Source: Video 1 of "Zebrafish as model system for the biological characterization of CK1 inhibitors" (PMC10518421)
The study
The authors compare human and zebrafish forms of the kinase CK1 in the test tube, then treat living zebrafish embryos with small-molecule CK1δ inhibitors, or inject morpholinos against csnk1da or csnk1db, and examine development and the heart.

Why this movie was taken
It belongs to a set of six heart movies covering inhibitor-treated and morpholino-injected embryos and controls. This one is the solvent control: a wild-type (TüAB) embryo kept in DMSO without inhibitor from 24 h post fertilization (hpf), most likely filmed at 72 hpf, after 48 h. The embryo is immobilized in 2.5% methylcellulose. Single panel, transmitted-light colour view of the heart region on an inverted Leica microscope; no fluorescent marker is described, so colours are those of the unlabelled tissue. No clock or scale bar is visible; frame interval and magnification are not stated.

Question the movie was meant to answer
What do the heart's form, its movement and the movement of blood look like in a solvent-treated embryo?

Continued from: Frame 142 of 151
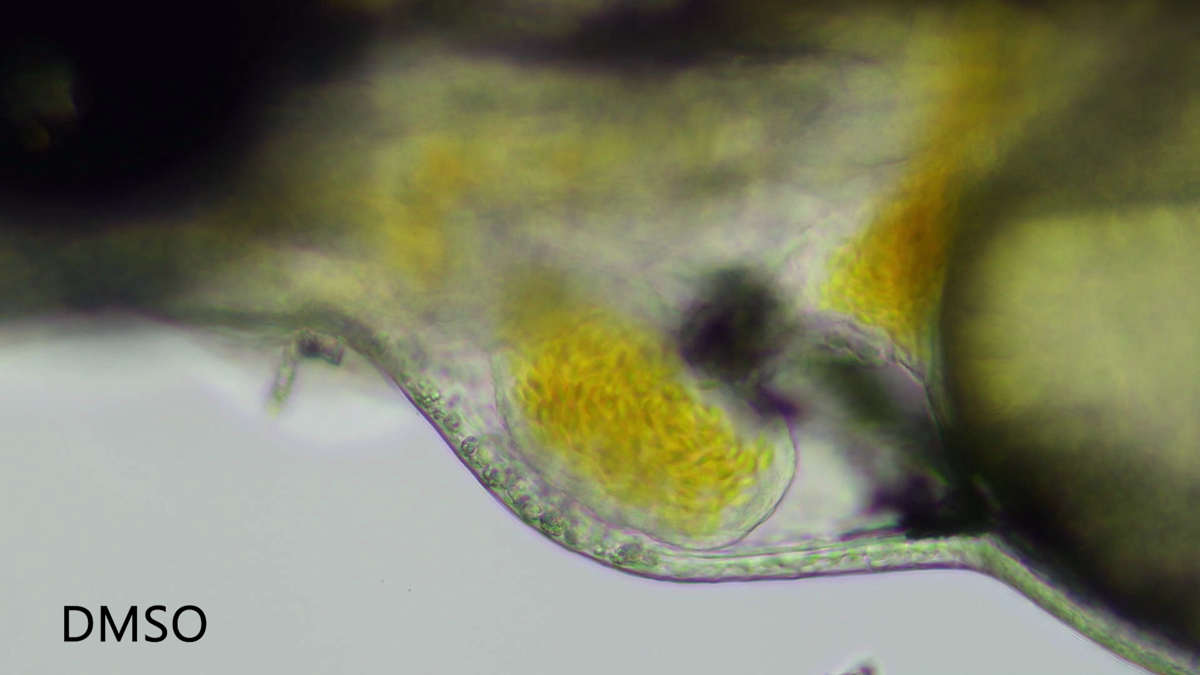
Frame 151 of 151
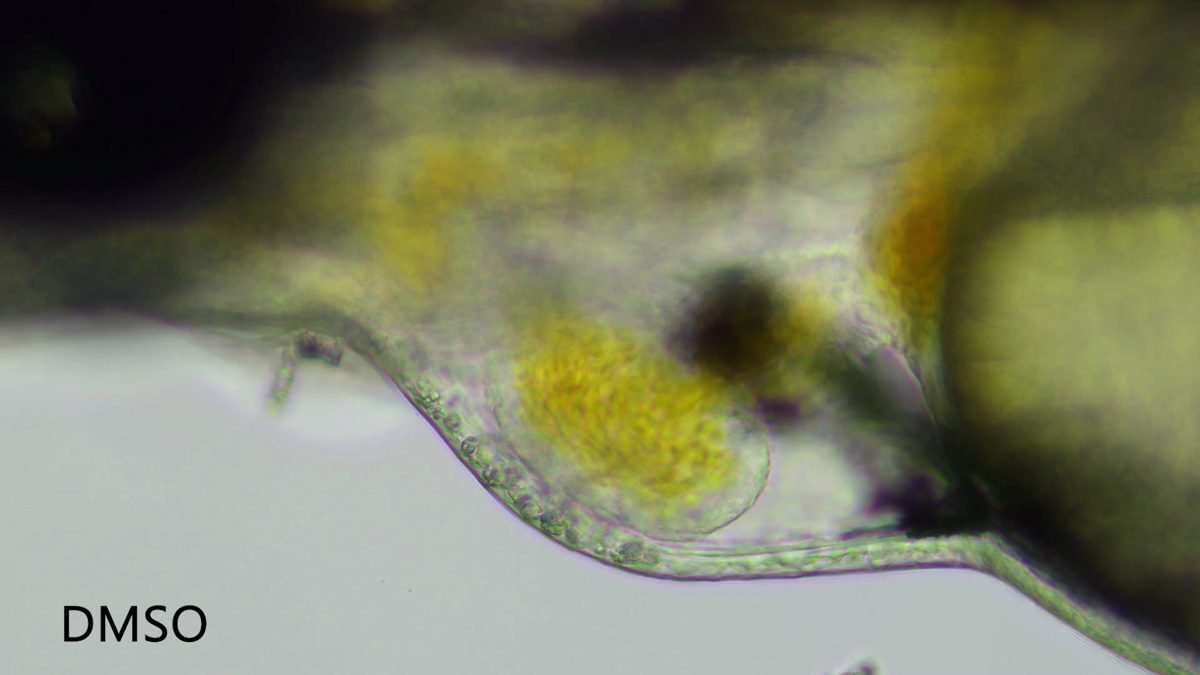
The heart goes through most of one more ordered beat and ends partway through ventricular filling. The ventricle ejects down to its irregular core while venous blood fills the atrium. The atrium then parts from the vein and empties to a small remnant beside the melanophore, leaving a clear gap at its inflow end. The ventricle has regained most of its blood, but its apex has not yet reached its full position. This is the phase expected near the end of an 11-frame cycle, so the rhythm holds to the last frame.

In this beat the thin strand is first seen on the canal side, separate from the ventricular core, and joins the core a frame later, while the ventricle is smallest. That order would suit early inflow from the atrium, but one frame of difference at this spacing cannot fix the direction.

The movie therefore shows a baseline of regular, mostly forward flow without obvious oedema. Without an untreated embryo it cannot show that DMSO is harmless, only that function stays stable during filming.

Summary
In this unlabelled embryo, haemoglobin-rich erythrocytes trace blood through a two-chambered heart, from the veins over the yolk into the atrium, across the atrioventricular canal into the ventricle, and out toward the gill arches. At frame 1 the ventricle is full. It ejects gradually until about frames 6–7 while venous blood fills the atrium. By frame 9 the atrium has contracted, its blood has parted from the venous pool, and a broad stream is crossing into the ventricle, which is full again by frame 12.

This sequence repeats every 10.9 frames on average, giving nearly 14 beats in all. Followed beat by beat, the intervals stay between 10.7 and 11.0 frames, with none dropped or extra. The last frame ends partway through filling. Regular pacemaker firing and delayed conduction at the canal, known from other work, probably set this order. Neither was recorded here.

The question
The movie answers this clearly in qualitative terms and partly in quantitative ones. The solvent-treated heart has two distinct chambers, a rounded ventricle with a clear wall, and no obvious pericardial oedema (frames 1, 33, 110). Its chambers contract alternately and regularly. Blood moves mainly forward from vein to atrium to ventricle (frames 1–12, repeated to frame 151), and the outflow and arch vessels darken in turn as the ventricle empties. Some blood remains after each ejection: the projected area of ventricular blood falls to roughly 40% of its full value, with little change from the first beats to the last.

Heart rate, absolute size and stroke volume cannot be obtained without a frame interval and scale. The blurred outflow and the melanophore over the canal leave small leaks unresolved. One embryo, with no untreated control, cannot show that DMSO is harmless.

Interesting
A thin strand of erythrocytes appears at the canal as the ventricle reaches its smallest size. Blood then stays in the gap, sometimes only as a faint band, until the main filling, while the ventricular core stops shrinking and widens slightly. This leans toward early inflow into the relaxing ventricle, but slight backflow through an immature valve or trapped blood remains possible. Its recurrence is fairly certain, its direction unknown. High-speed imaging of labelled erythrocytes and endocardium, in an embryo without melanophores, would resolve it.

The ventricular apex loses its erythrocytes first and refills last, leaving blood between canal and outflow. This may reflect stronger apical narrowing, chamber shape or a changing focal plane. I am confident of the pattern in this view, but not its cause. Fast light-sheet imaging of muscle and calcium reporters would separate these.

The embryo moves from about frame 52, most strongly at frames 66–69, yet the beat keeps its timing throughout. The head and yolk shift toward each other, so simple movement of the dish or stage cannot explain it. The embryo probably twitched or rolled without disturbing its pacemaker. Filming trunk and heart together, with and without a neuromuscular blocker, would test this.

